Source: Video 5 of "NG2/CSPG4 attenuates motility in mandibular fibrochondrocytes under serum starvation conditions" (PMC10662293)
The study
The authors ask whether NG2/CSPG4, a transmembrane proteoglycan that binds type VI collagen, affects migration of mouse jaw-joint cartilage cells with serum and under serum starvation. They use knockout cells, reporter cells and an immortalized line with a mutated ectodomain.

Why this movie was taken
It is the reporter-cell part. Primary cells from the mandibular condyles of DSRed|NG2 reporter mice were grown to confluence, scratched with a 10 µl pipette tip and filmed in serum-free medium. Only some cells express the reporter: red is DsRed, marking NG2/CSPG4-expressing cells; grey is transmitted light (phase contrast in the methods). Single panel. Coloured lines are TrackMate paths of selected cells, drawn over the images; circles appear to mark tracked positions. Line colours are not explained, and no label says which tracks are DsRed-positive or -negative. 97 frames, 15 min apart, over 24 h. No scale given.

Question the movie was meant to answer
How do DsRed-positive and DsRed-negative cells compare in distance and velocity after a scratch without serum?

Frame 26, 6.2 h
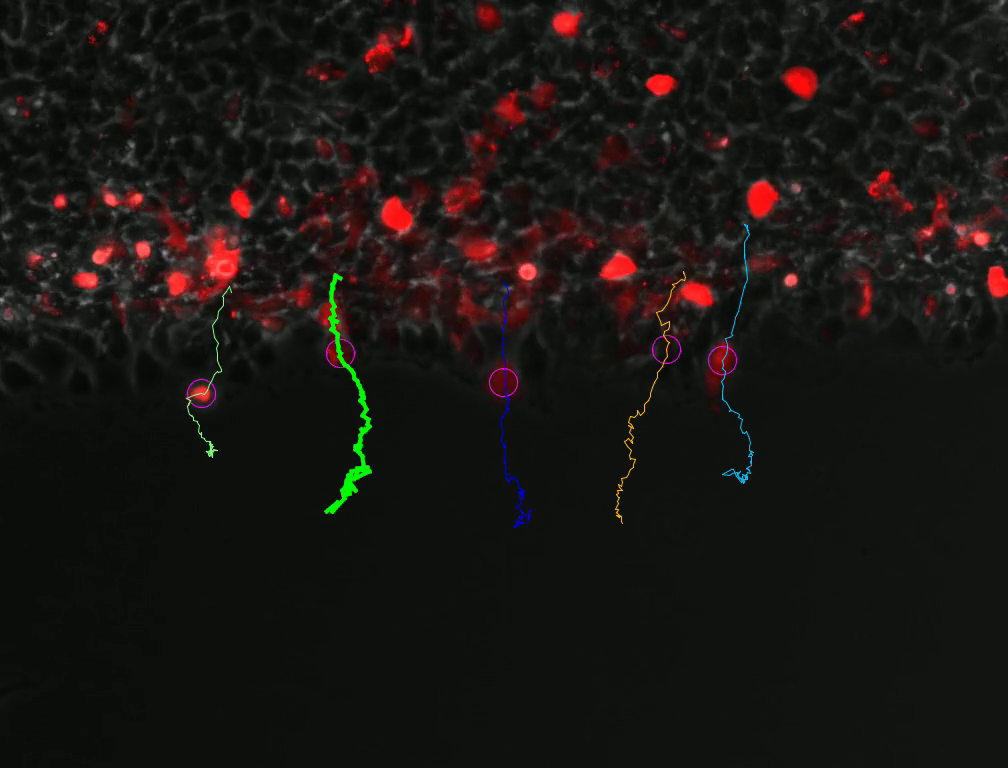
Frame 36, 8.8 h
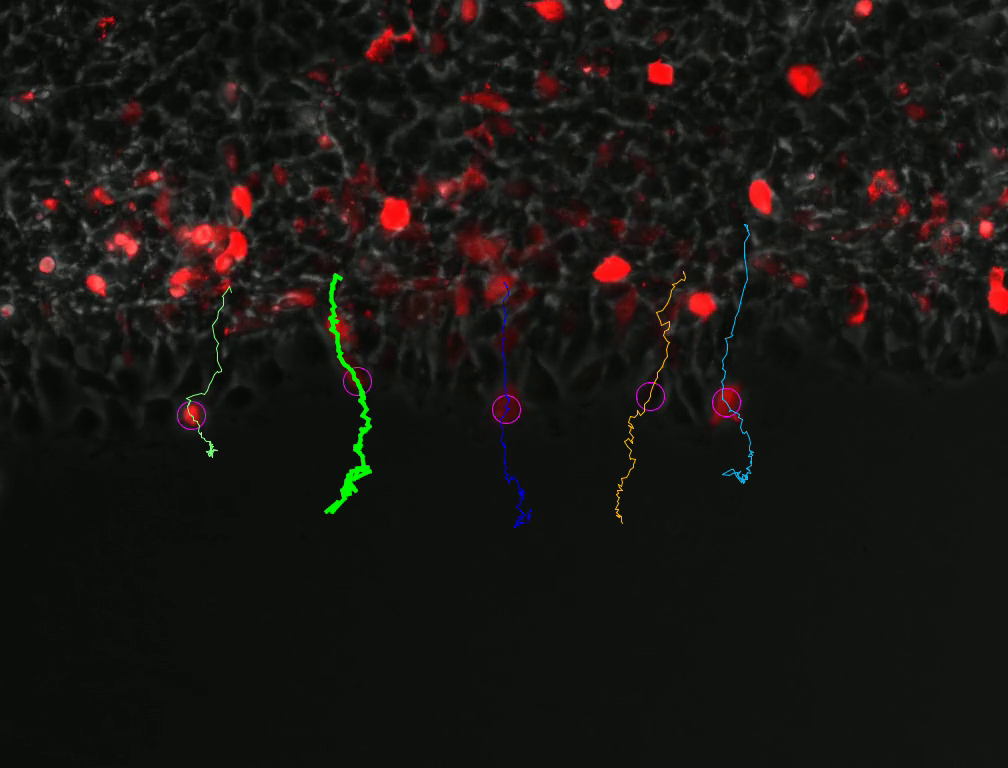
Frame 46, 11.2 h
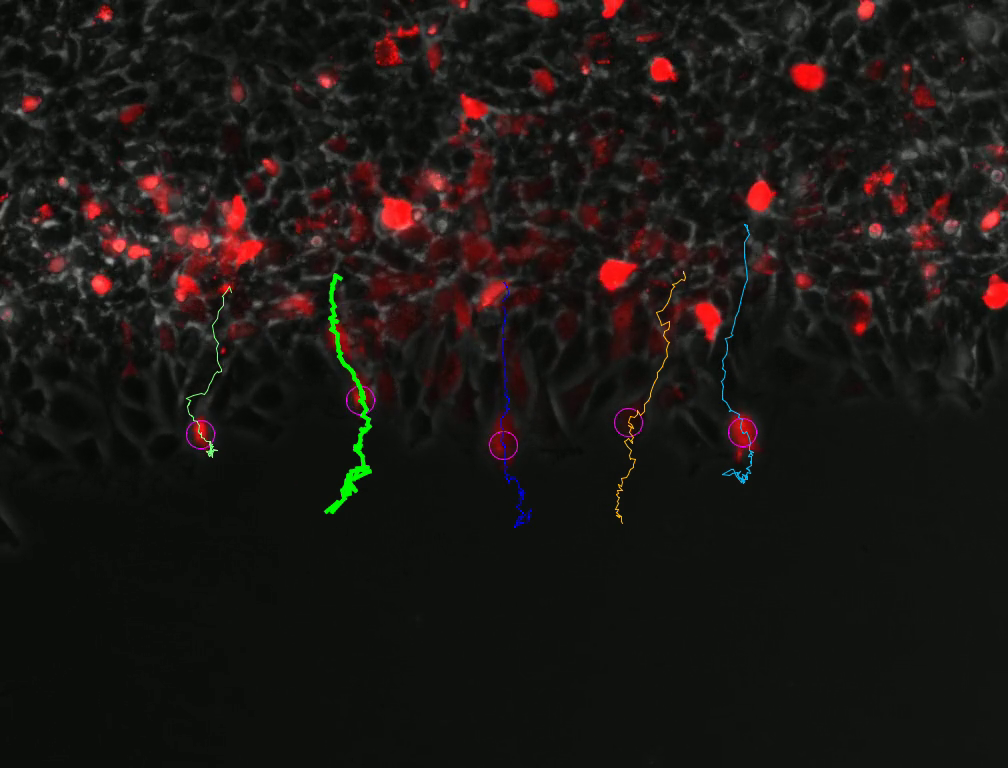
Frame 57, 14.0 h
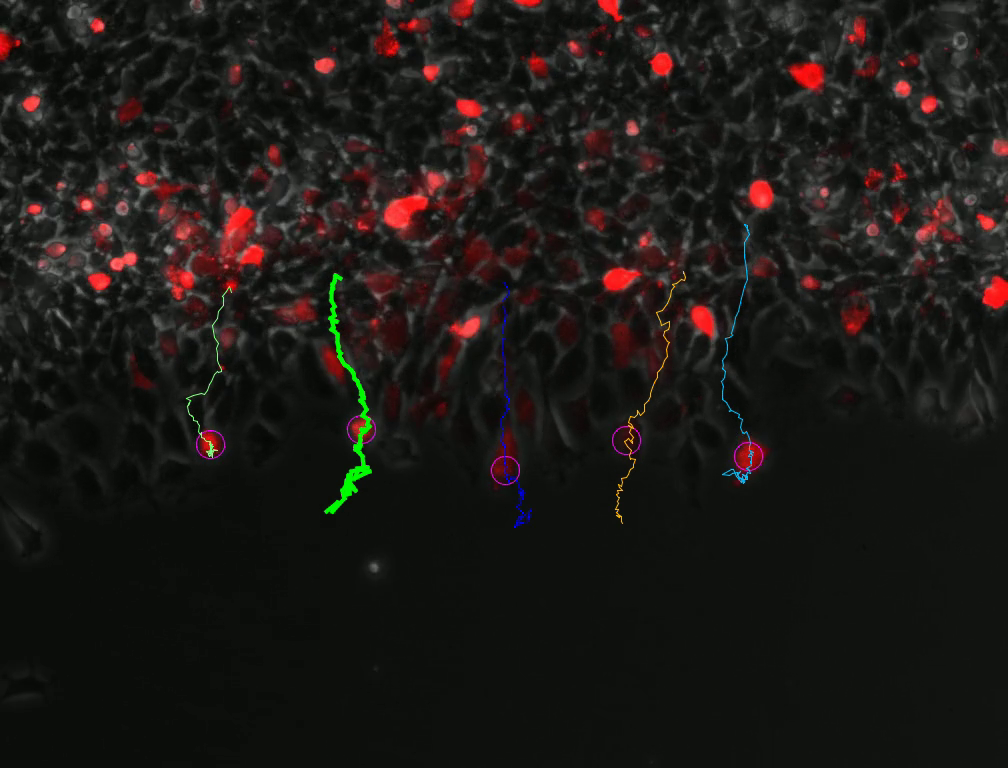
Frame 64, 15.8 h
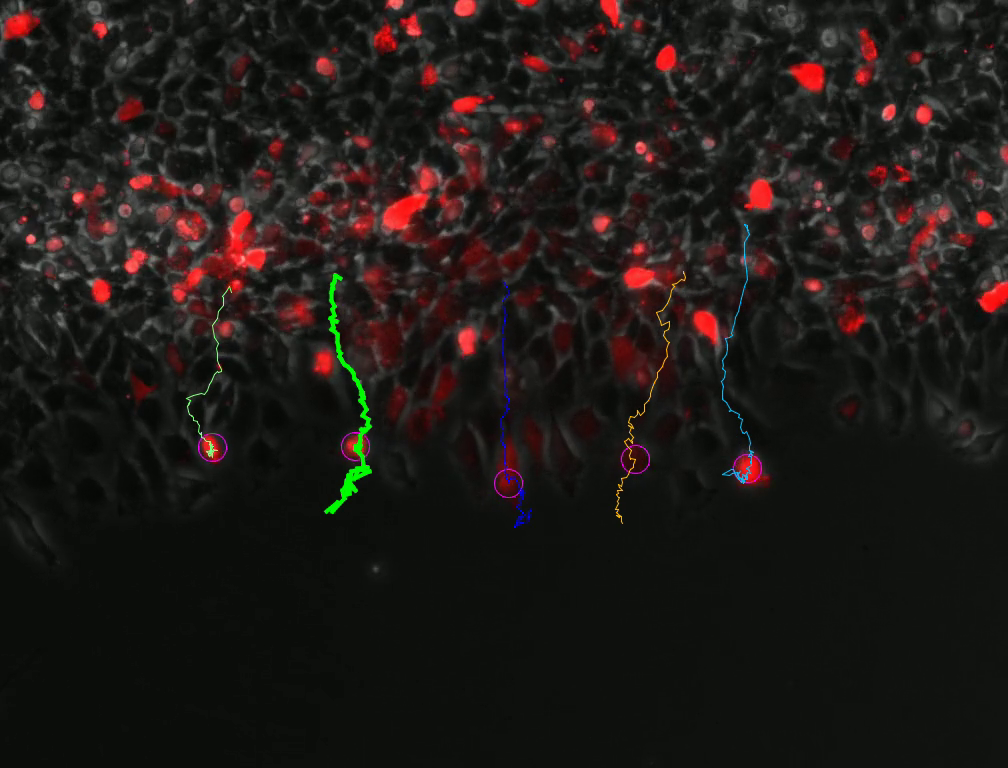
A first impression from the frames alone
A bright reporter cell may engulf or wrap around a rounded neighbour. Seen: this cell is compact or polygonal until about 9 h. At 9.5 to 10.2 h it develops a notch or hook on one side. A small round body sits in or against that notch at about 10.8 to 11.2 h, and by 12.2 to 13.5 h the cell has a curved arm on that side. It then becomes a longer, smoother body. Known: many non-professional phagocytes, including mesenchymal cells, can clear dying neighbours. Inference: the hook could be a phagocytic cup, so NG2-high cells might clear scratch debris. Two overlapping cells, or ordinary protrusion past a body lying on top, would look similar. The notes only describe this cell as lagging.

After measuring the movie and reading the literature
Bright cell's hook not shown to be engulfment
One strongly red cell near a scratch wound has a small round body beside it for about four hours and then stretches an arm past that spot, but the body is never seen to enter it, so crawling past debris and a neighbour explains these pictures more simply than engulfment.

The tests that would decide this, z-stacks, unsaturated red, a membrane dye and acid-sensitive labelled corpses, do not exist for this movie. What follows rests on one cell and one body.

The first reader saw a bright reporter cell behind the old wound edge form a hook around a rounded body. The body is there. A disc about 12-14 pixels across, beside a cell about 30 pixels wide, emerges at 9-10 h, is sharpest at 10.5-11.25 h with a granule inside, and fades until about 13 h. It is in the phase signal over many frames, so it is not a display artefact.

The wrapping is not established. While the body is clearest, the outline is hollowed by 13-20 pixels, no more than this cell's earlier median of 21. An arm appears for one frame at 12.25 h and withdraws. The lasting arm starts at 13.25 h, when the disc can no longer be told apart. The same cell made an equal hollow at 5.5 h with no visible body. In other bright segments, 4 of 8 made hollows of at least 45 pixels once merged masks were removed; an earlier, higher count was wrong.

Some measurements go the other way. This cell's deep hollows cluster after the body, 15 of 19 frames at 12.25-17.25 h, mostly where it had been. Its area rose by about one disc area for some 4.5 h before falling back. A ring appears inside the outline at 14.25-14.5 h, though on the far side and without a path to it. The body's end is not seen, and saturated red would hide cargo. Uptake is therefore unproven rather than excluded.

My preferred reading, an inference, is debris in a crevice plus ordinary protrusion past a dim red neighbour, which fills the later hollow. If the body was taken up, that neighbour is at least as good a candidate: one phase border seems to enclose both at 10-11 h. Nothing here tests whether NG2 matters.

The two other movies opened lack the reporter. The source paper's Figure 6, the parts of its text read and the supplements do not report engulfment. The nearest opened paper already reports debris uptake by jaw-joint chondrocytes and warns about particles sticking outside; cup-like engulfment by fibroblasts is also documented. What would be new, NG2-marked cells doing this after a scratch, is not shown.

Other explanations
1. The disc is a vacuole of, or was taken up by, the dim red neighbour (about 16%). For: at frames 41-45 one bright phase border seems to enclose disc and dim cell, and at 52-54 the disc fades into that cell. Against: the two look separate at 47-50; one focal plane cannot decide.

2. The bright cell engulfs the body (about 10%). For: arm at frame 50, later hollow at the same site, temporary area gain, and a ring about 10 px wide inside the outline at about (390, 216), frames 58-59. Against: no continuous path from notch to ring, which lies on the far side and is not followed after 59; no cup seen closing; area returns to or below its former value. Saturation (about half of the pixels above 250) makes the absence of a red inclusion uninformative.

3. Bleb or fragment shed by the bright or dim cell (about 4%). For: weak red signal. Against: no connection seen, and glow can mimic weak red.

4. Display or compression artefact alone: rejected for the body, which is in the phase signal over many frames; saturation and chroma blocks do blur the exact outline.

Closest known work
PMC3543453 (opened, passages) is nearest: CD163-positive chondrocytes and uptake of dye-labelled debris made from rat jaw-joint chondrocytes, measured by flow cytometry, with live-cell observation. Same: jaw-joint cartilage cells and debris. Differs: CD163 not NG2, labelled debris. It warns that latex particles stick to chondrocyte surfaces and give false positives. Left as new: only NG2 reporter status after a scratch, in one unproven contact.
PMC6796833 (opened, passages): NIH3T3 cells engulf dying peers with pseudopod, pull, cup and lysosomal marker; that sequence is not seen here.
PMC9889886 (opened, passages): NG2-bearing oligodendrocyte precursors ingest axon pieces, by electron microscopy; different tissue and much smaller cargo.
PMC11390485, PMC3312890 (abstract openings only): hair follicle stem cells and cultured astrocytes clear dead cells.

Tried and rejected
Segmented the cell in all frames. Looked for holes in the red mask: 0 in every frame printed, uninformative because red is saturated. Compared disc red with equal-distance surroundings: marginal. Followed phase inside the outline at frames 51-89: a ring at 58-59 with no path to it. First base rate in other cells was inflated by merged masks, so it was redone with merges removed; this lowered it from 6 of 6 to 4 of 8 segments and is the version used. Viewed two regions of other bright cells. Blob counts include cell borders and used different thresholds per movie, so they show a trend only. I dropped my earlier statement that the body is followed leaving or staying intact: its end is simply not resolved.

